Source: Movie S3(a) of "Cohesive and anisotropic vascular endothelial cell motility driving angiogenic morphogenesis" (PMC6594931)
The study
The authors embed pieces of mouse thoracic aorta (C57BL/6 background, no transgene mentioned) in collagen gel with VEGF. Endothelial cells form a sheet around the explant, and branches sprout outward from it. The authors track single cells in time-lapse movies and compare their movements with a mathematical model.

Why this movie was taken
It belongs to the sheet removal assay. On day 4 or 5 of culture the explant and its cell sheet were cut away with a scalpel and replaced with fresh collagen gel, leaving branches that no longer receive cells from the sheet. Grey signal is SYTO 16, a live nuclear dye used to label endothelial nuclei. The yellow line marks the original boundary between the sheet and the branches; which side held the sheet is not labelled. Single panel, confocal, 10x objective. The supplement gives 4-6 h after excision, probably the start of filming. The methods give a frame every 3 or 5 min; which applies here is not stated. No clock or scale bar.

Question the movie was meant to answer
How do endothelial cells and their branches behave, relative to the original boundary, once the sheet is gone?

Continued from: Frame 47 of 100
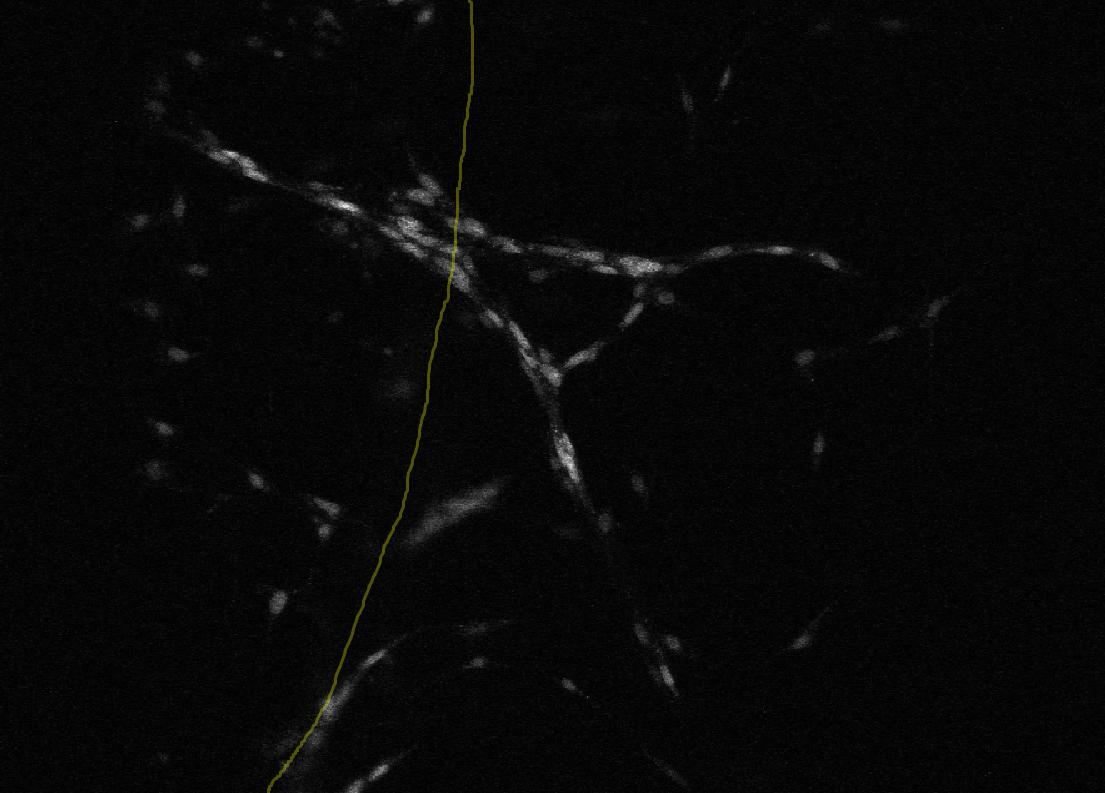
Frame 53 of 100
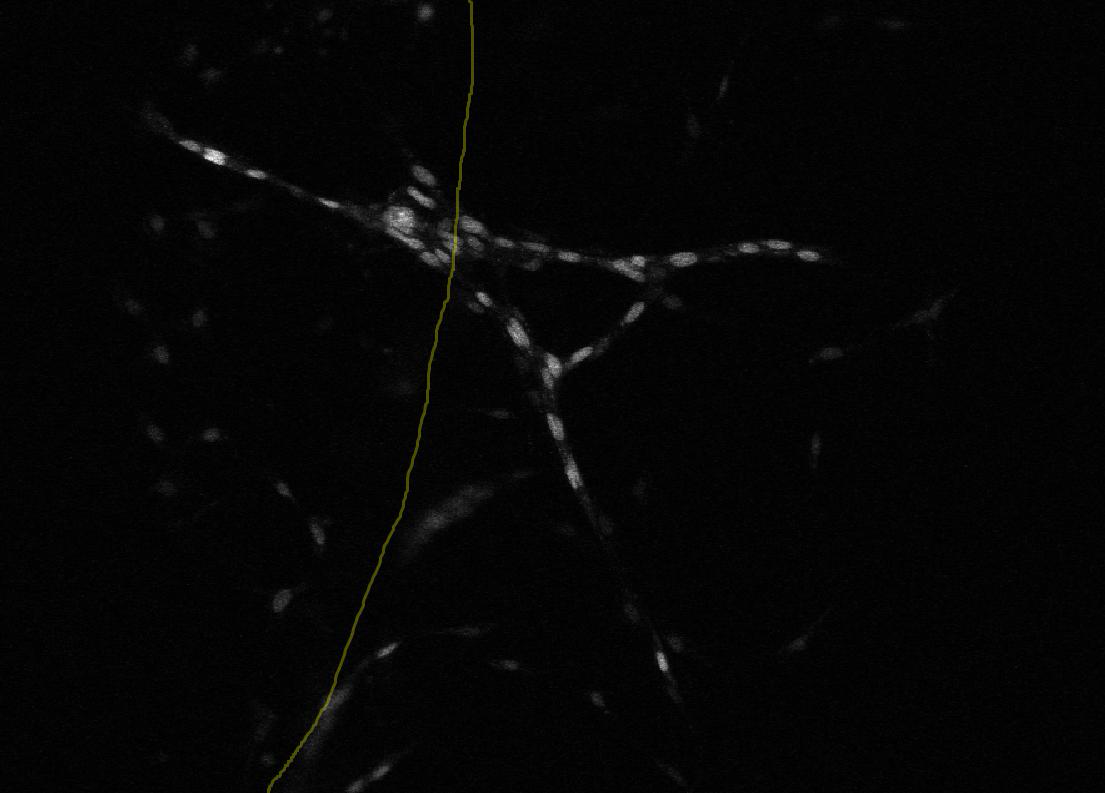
The network is now sorting its cells between a thinning rearward stalk and a denser base. The rearward sprout's front nuclei advance modestly and spread into single file, while the stalk behind them holds only a few well-spaced nuclei. The base cells draw instead into a rounded knot beyond the boundary. Cells leaving the fork strand have not been replaced, opening a gap at the boundary early in the interval; faint staining across it suggests the strand still holds.

The outward branch's leader now slips back while two followers move forward, so its nuclei bunch near the tip. A leader is thus not committed to advancing, and followers do not simply copy it.

The long arm's bright mass near the fork resolves into two nuclei, one moving toward the fork and one slightly tipward. They were probably overlapping cells, as no condensation is seen. Nearer the tip, the bright nucleus drifts back, but a dimmer one now shows ahead of it and holds the end of the arm, so the tip has not withdrawn as a whole. Nuclei also look sharper, perhaps from better focus, so some spacing may only be easier to see.

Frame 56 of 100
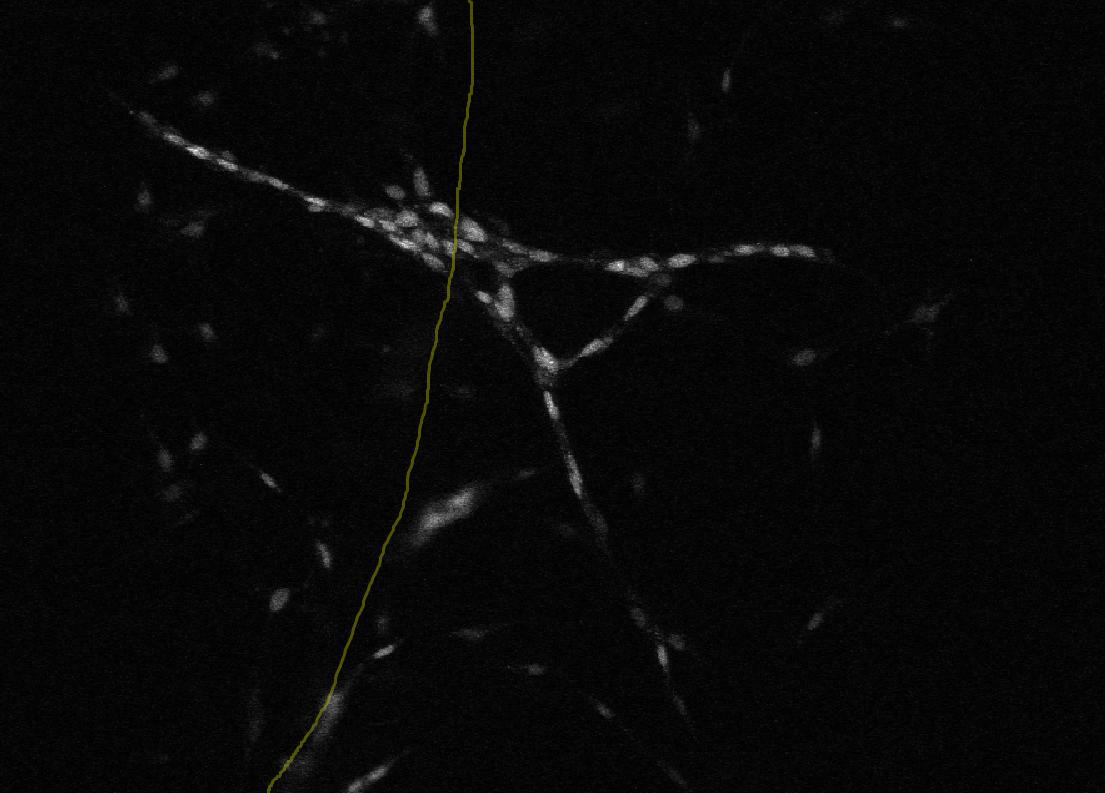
The rounded knot at the base is unpacking and resupplying the rearward sprout, so it was a temporary store of cells rather than a settled structure. Its bright core loosens into separate nuclei lined up toward the sprout. The previously sparse stalk fills with closely spaced, stretched nuclei, while the front of the file advances farther into fresh collagen. One cell instead joins the shorter projection, whose second nucleus drifts back toward the boundary.

The strand from the fork is finding a new attachment. A faint process first links it to the root of the outward branch; its large nucleus then climbs steadily toward that link, while a smaller nucleus stays on the older path to the base. The gap at the boundary is therefore probably being bypassed by new cell contacts, although junctions are unseen.

Nuclei also clear a stretch of the outward branch between base and loop corner, with those near its tip bunched. The long arm's gap persists, its nucleus nearest the fork still retreating.

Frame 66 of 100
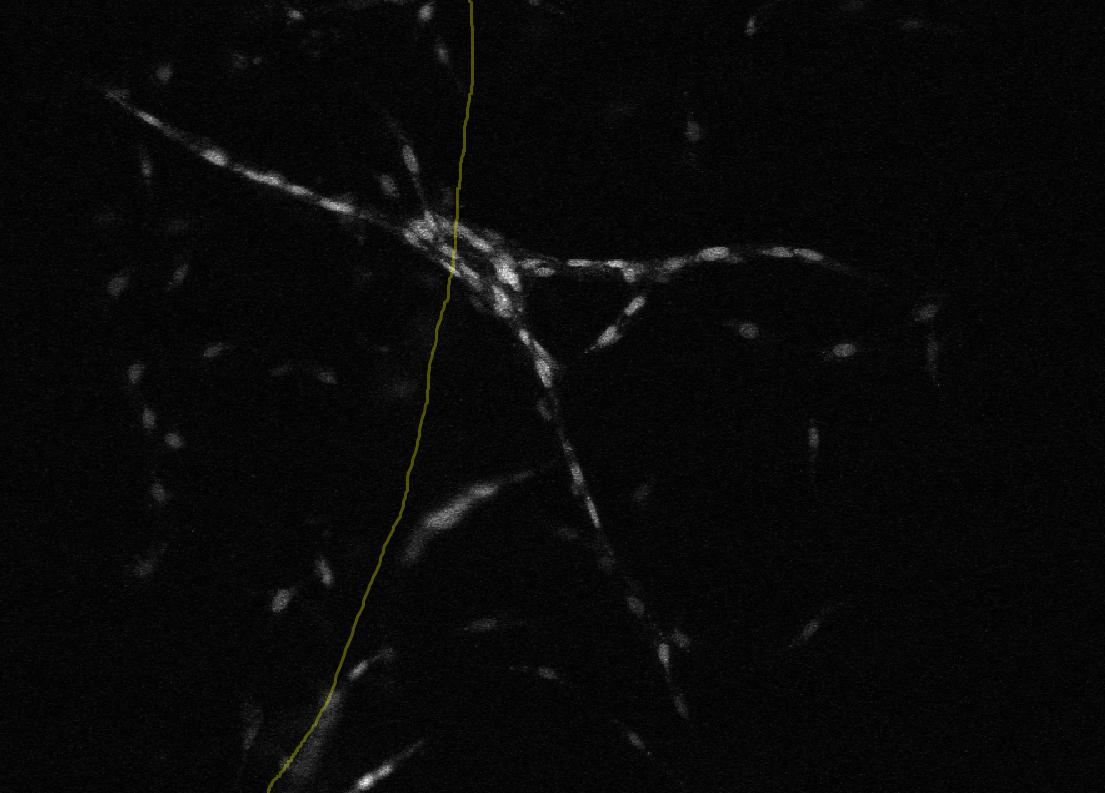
Cells are flowing back through the base, which is tightening and shifting toward the outward network. Nuclei leave the fork and climb the strand, while the long arm's nucleus nearest the fork moves up into it. At the boundary, base nuclei line up along the old path. The strand reconnects there as a thick cord, so my suggestion that a new link would bypass this gap was premature: both routes now converge. The base's rear edge draws in toward the boundary, probably through cell migration and cord tension.

The rearward sprout nevertheless extends modestly, its nuclei spacing out and its root thinning. The shorter projection becomes a narrow branch, with a stretched nucleus and a fine leading process.

Nuclei refill the outward branch between base and loop corner, though its leader barely advances. The short arm's nuclei withdraw from the fork, leaving almost no visible link; the loop may be opening there, but unlabelled cytoplasm could still connect it.

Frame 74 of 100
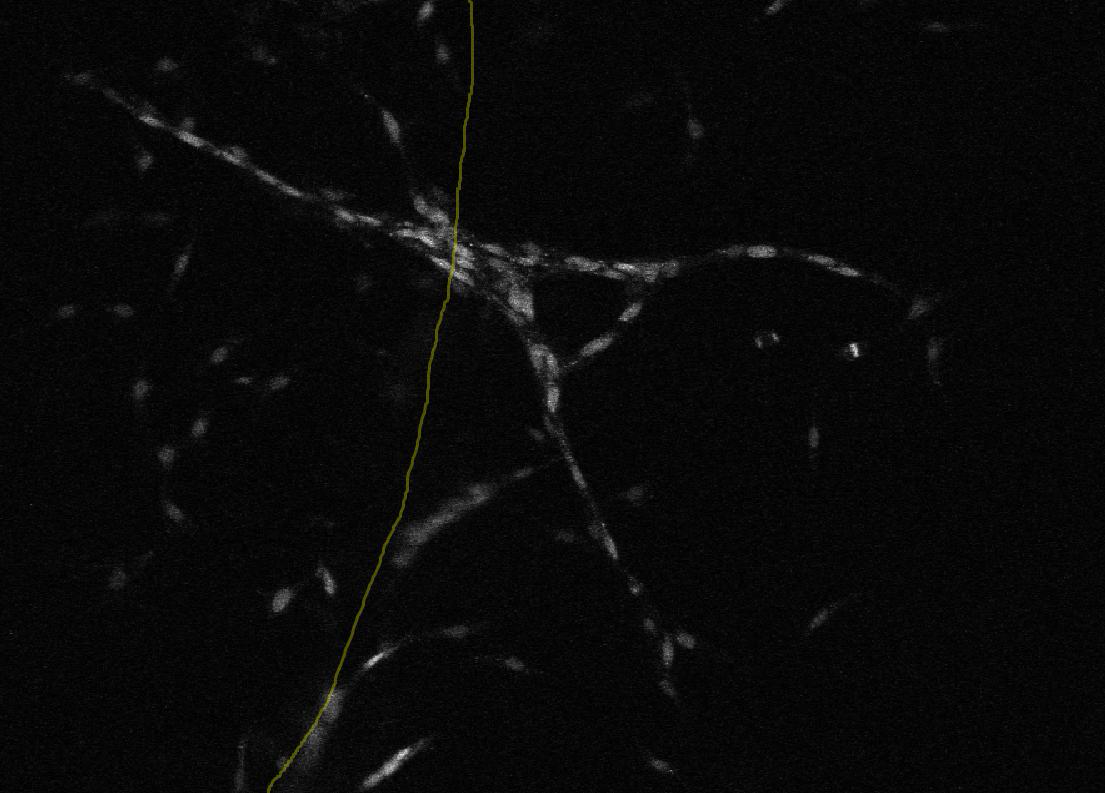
The base sends cells rearward again, while local division becomes visible inside the isolated network. Base nuclei spread into the rearward sprout's root and fill it. At the front, a dim foremost nucleus still extends farther, but the bright nucleus behind it stops and turns back by about frame 70, so the sprout's own cells begin to disagree on direction. The base's inward tightening was a fluctuation. The shorter projection's leader also advances, but a cell beside it reverses and joins its root, another case of neighbours choosing opposite directions.

Nuclei in the short arm shift back and restore a visible link to the fork, so my suggestion that the loop was opening there now looks wrong. The outward branch's leader advances again, its fine process nearly reaching a cell ahead; contact is unproven.

In the long arm, a nucleus condenses into a bright bar, then two nuclei lie along the arm's axis. This is probably metaphase and division, which could partly replace lost supply. Two lone cells below the outward branch also condense, one into a bar and the other into paired bodies; mitosis is likely, apoptosis possible. The arm's foremost nucleus still retreats.

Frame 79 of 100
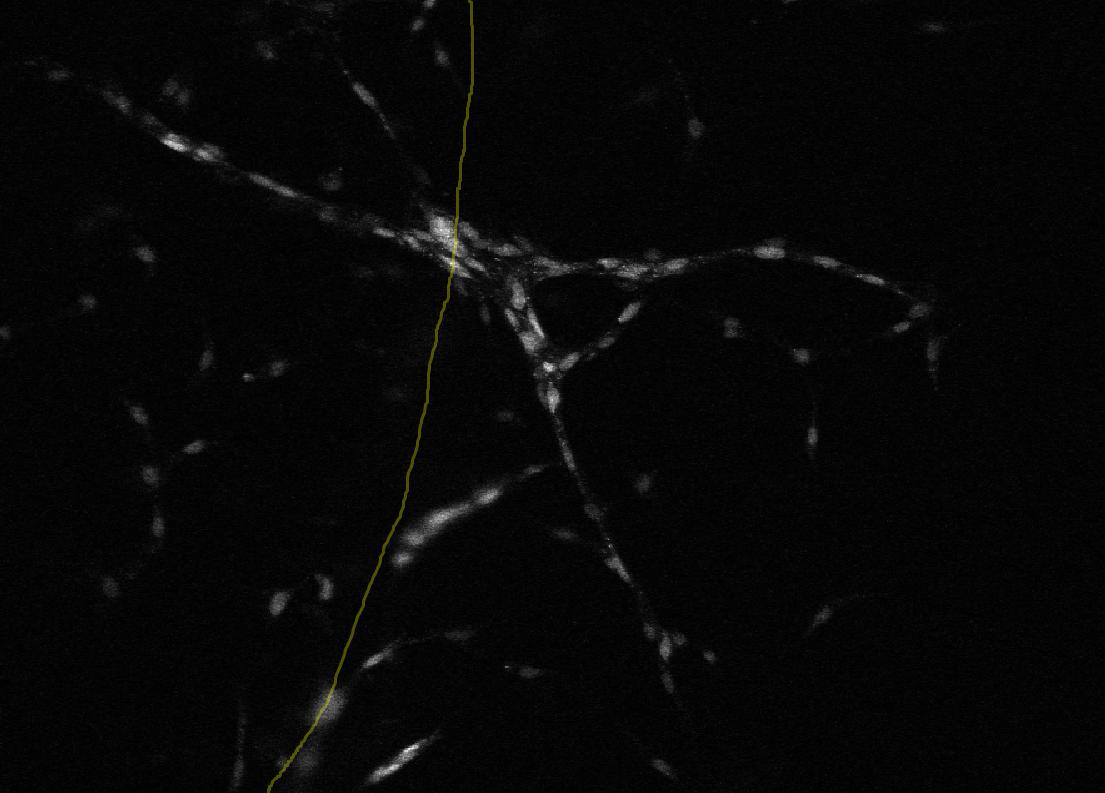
The rearward sprout is coming apart at its front: its foremost cell presses on while followers turn back. The dim lead nucleus moves farther into the gel and a gap opens behind it. The bright nucleus that had trailed it travels back instead until it meets one coming forward, and the two bunch, while the root dims and thins. The shorter projection's leader moves steadily away, trailing a fine link, while the cells at its root are gathered into a compact knot at the boundary.

Both condensed lone cells below the outward branch divide. The bar splits at once into two nuclei that move apart, and one daughter travels to the outward branch's tip, where the branch's own process now reaches the cell ahead. The paired bodies of the other cell become two nuclei that stay in contact. Outside divisions may therefore supply the branch, though junctions and cell identity are unseen.

A short-arm nucleus moves into the fork, strengthening that end of the loop, but another nucleus at the fork has just become condensed and irregular. In the long arm, a mid-arm nucleus shifts tipward and a cell leaves the tip's side, so the arm's retreat is not uniform.

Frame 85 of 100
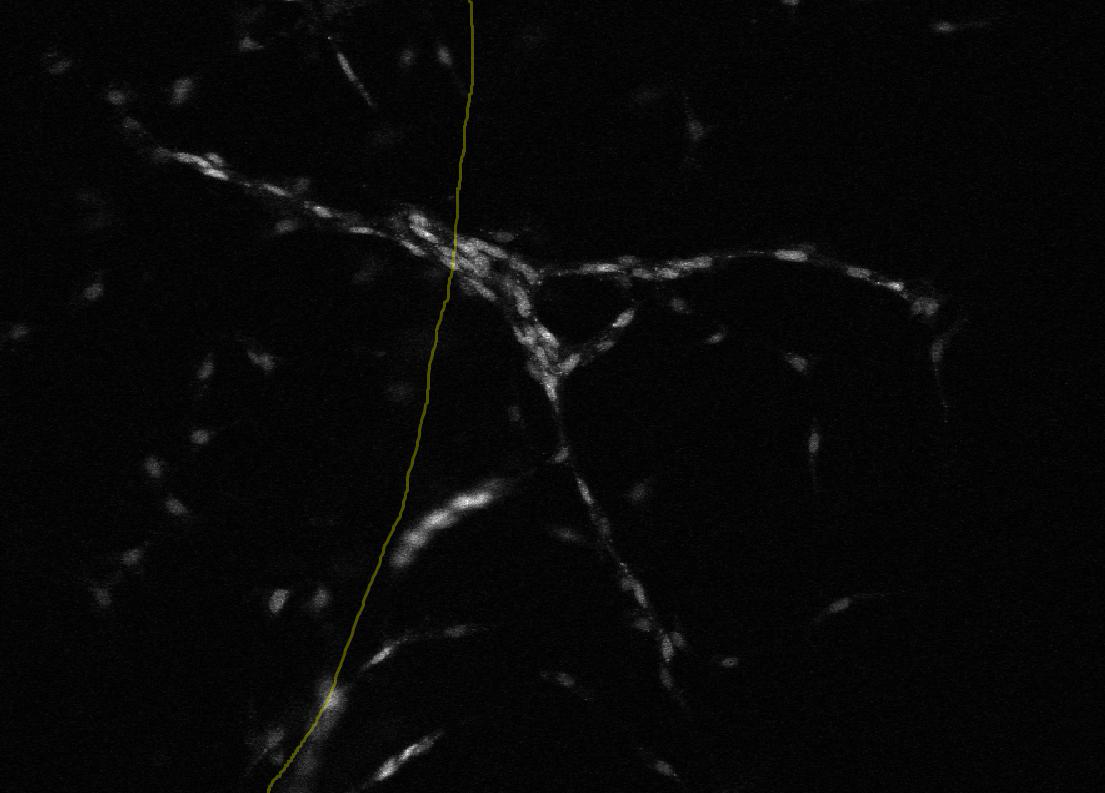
The network is losing two connections and gaining another as its cells redistribute. The shorter projection's leader keeps moving away and its thin link to the base disappears early, so it has probably detached, although unlabelled cytoplasm could persist. The knot at its root loosens into stretched nuclei that line up along the cord and refill the rearward sprout's root. At the sprout's front, the bright pair slips back and then stalls; the dimmer nuclei ahead are left as separate cells with little visible link, so refilling the stalk does not guarantee tip advance.

The loop is opening at its outer corner, where staining between the short arm and the outward branch fades after about frame 83. A daughter of the lone cell below moves toward this gap.

From the separate strand below the base, the leading nucleus quickly reaches the long arm and stays there, trailing a faint link. This suggests lateral joining, a cell source independent of the sheet, though junctions are unseen. Just above, a nucleus moves into the fork, leaving the arm's upper stretch thin.

In the outward branch, followers advance steadily and bunch at a nearly stationary tip. At the fork, the condensed nucleus breaks into several small intense fragments that fade within about three frames. No daughter nuclei emerge, so one cell there has probably died by apoptosis.

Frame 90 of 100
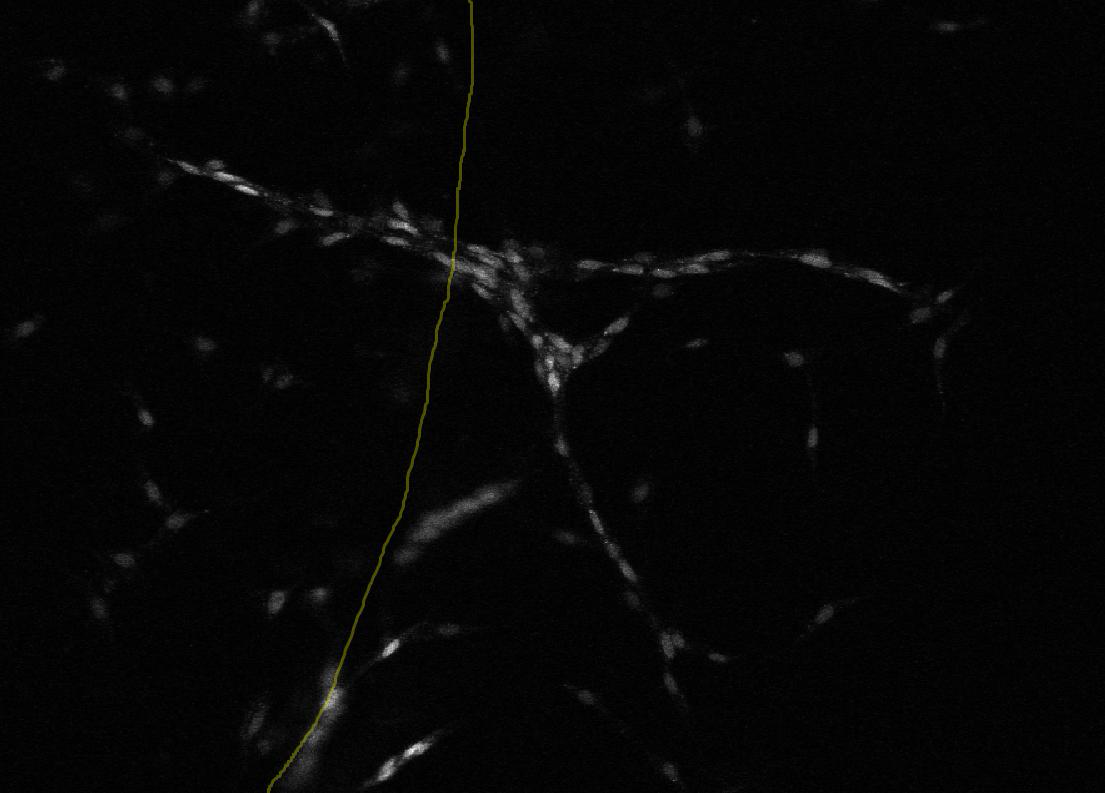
The base's cells are loosening along the root of the rearward sprout, yet the sprout as a whole still does not lengthen. The dense knot at the boundary gives way to separate nuclei spread two or three abreast along the root. One of the bright front pair travels back toward them while its partner roughly holds the front. Supply and tip advance are again uncoupled. The detached leader keeps migrating away, supporting true separation.

In the outward branch, followers keep moving tipward until one draws level with the leader, while one of the dimmer cells clustered at the tip moves off ahead. Nuclei clear the branch's root, leaving a gap beside the base that unlabelled cytoplasm may still bridge.

The loop is now open at its corner: the short arm ends without a visible link to the outward branch, and the lone cell's daughter sits in the gap. The other end of the short arm stays attached to a crowded fork.

At the long arm's tip, a cell beside it becomes joined by a faint process, while a lone cell farther out shifts toward it; this may be an early side connection. The separate strand's link to the arm fades as the strand itself dims, so the lateral joining is now uncertain: the link may have withdrawn or simply left the focal plane.

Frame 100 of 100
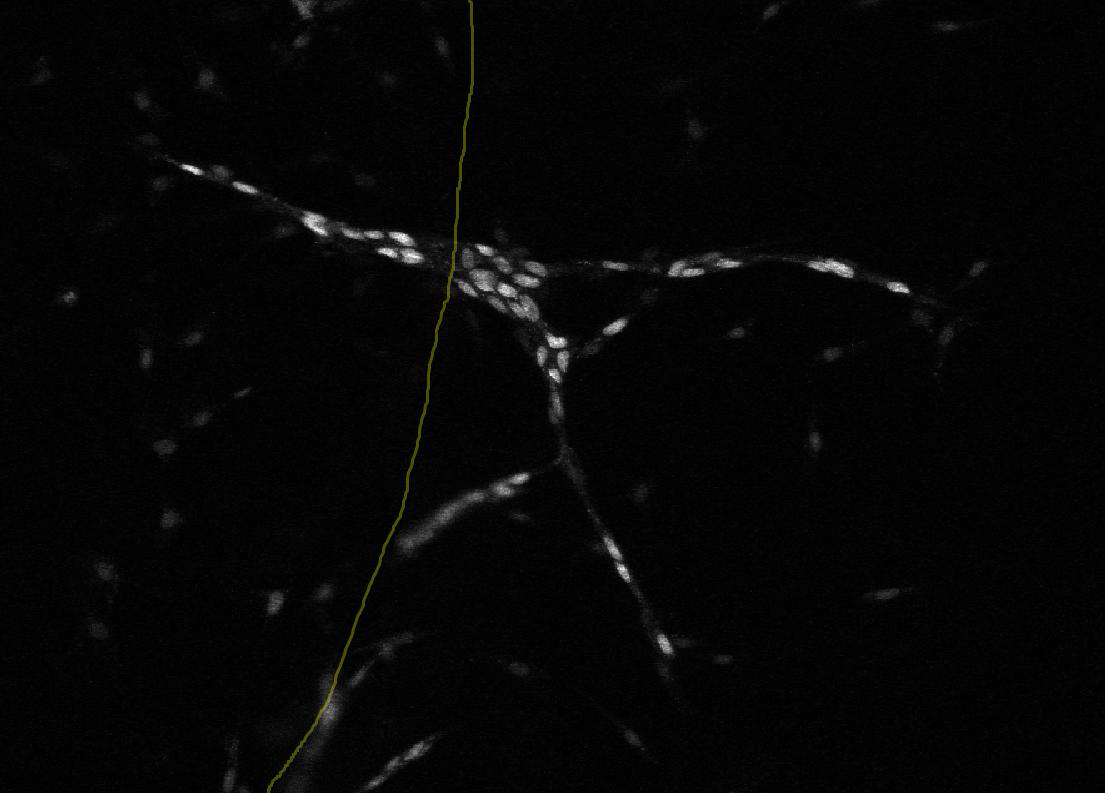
The isolated network ends with cells still moving in both directions and its side connection to a neighbouring strand restored. That strand extends a fine process that reaches the long arm partway through the interval, then persists as its front nuclei advance behind it. The arm is slightly kinked at the contact, which suggests tension, so the lateral joining I called uncertain now looks more likely, though junctions remain unseen.

In the rearward sprout, one former front nucleus travels all the way back to the root, where the spread nuclei draw into a tighter cord, while the tip stays about four nuclear lengths short of its frame 79 front. The sprout is compacting and being drained, not extending. Base cells regroup just outward of the boundary into a packed cluster, leaving fewer nuclei at the crossing; their sharper outlines at the end probably reflect focus.

At the outward branch's tip a follower passes the leader and advances modestly, while the old leader falls back; a thin link spans the depleted root. The loop's corner stays open. The daughter cell that sat there joins the end of the short arm, then edges back toward the outward branch at the end. The cell beside the long arm's tip swings away from the lone cell beyond it and back again, but no lasting link forms. Without the sheet, branch cells thus remain motile and occupy both sides of the boundary.

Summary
Endothelial branches in collagen grow by sharing motile cells: leaders extend into matrix, while followers move forward, reverse, overtake or switch routes. At 3 or 5 min per frame, the movie covers about 5 or 8 h, probably starting 4-6 h after excision. By frames 9-25, base cells crossed the cut and formed a rearward sprout in fresh collagen, while the long arm advanced under a new leader that had overtaken the old one, and two outward structures apparently joined into a loop. From about frame 28 that leader probably turned back, and by frames 43-53 it and other cells had left the arm for the fork, while the outward branch grew past the loop. The base alternately stored cells and fed the rearward sprout. Its bright front cells turned back from about frame 70 while dimmer ones pressed on and were left nearly separate; by frame 100 its front was about four nuclear lengths short of its frame 79 position. The loop opened at its outer corner from about frame 83. The outward branch kept a large gain, the long arm fell back from its farthest point but stayed ahead of its start, and the base packed outward of the boundary.

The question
Without the sheet, the cells stay motile and mostly cohesive, and move both ways across the original boundary. Frames 9-25 show a new branch growing into the emptied side, frames 25-47 show outward growth continuing, and frames 43-53 show a branch thinning as cells leave it. Frames 70-100 show that rearward extension was not sustained, while outward extension was. Some cells also left the cords and wandered alone. Two companion movies of the same assay likewise show new growth on both sides of the line. The movie therefore answers clearly that isolated branches can still extend, and in both directions. It answers only partly how much the sheet matters: there is no intact control, the sheet side is inferred, and nuclei leaving focus cannot always be told from cells leaving.

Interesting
1. Leadership is temporary, and cell supply and tip advance separate. One nucleus overtook to lead the long arm (frames 11-14), then probably turned back to the fork (frames 28-47); in frames 79-90 the rearward sprout's root refilled, yet its tip stalled or retreated. Models of sprouting produce overtaking from random forward and backward movement alone (PMC4654812); tip adhesion or matrix may also limit growth. I am fairly sure of the events, less of the cause. Tracking nuclei in 3D with a membrane marker and collagen imaging would test it.

2. Branches connect sideways, and connections can be lost. The loop formed early and opened after frame 83, while a neighbouring strand reached a kinked long arm (frame 100), suggesting anastomosis under tension. I am moderately sure of contact, unsure of junctions or lumen. VE-cadherin imaging, laser cutting and dye filling would test these.

3. Division continues without the sheet. Eight condensed nuclei gave paired bodies or daughters: two within the network (base, frames 1-3; long arm, 73-74) and six in neighbouring or lone cells (14-15, 17-20, 29-33, 42-44, and two at 74-76). One nucleus at the fork instead broke into fragments (79-82), probably apoptosis. A daughter reached the outward branch's tip and another the short arm's end, so lone cells might supply branches. SYTO 16 cannot identify them as endothelial; in aortic explants, pericytes also migrate independently of endothelial cells and proliferate (PMC6770602). Division is likely, recruitment tentative. CD31 and mural or macrophage markers, lineage tracing and blocking proliferation would test this.

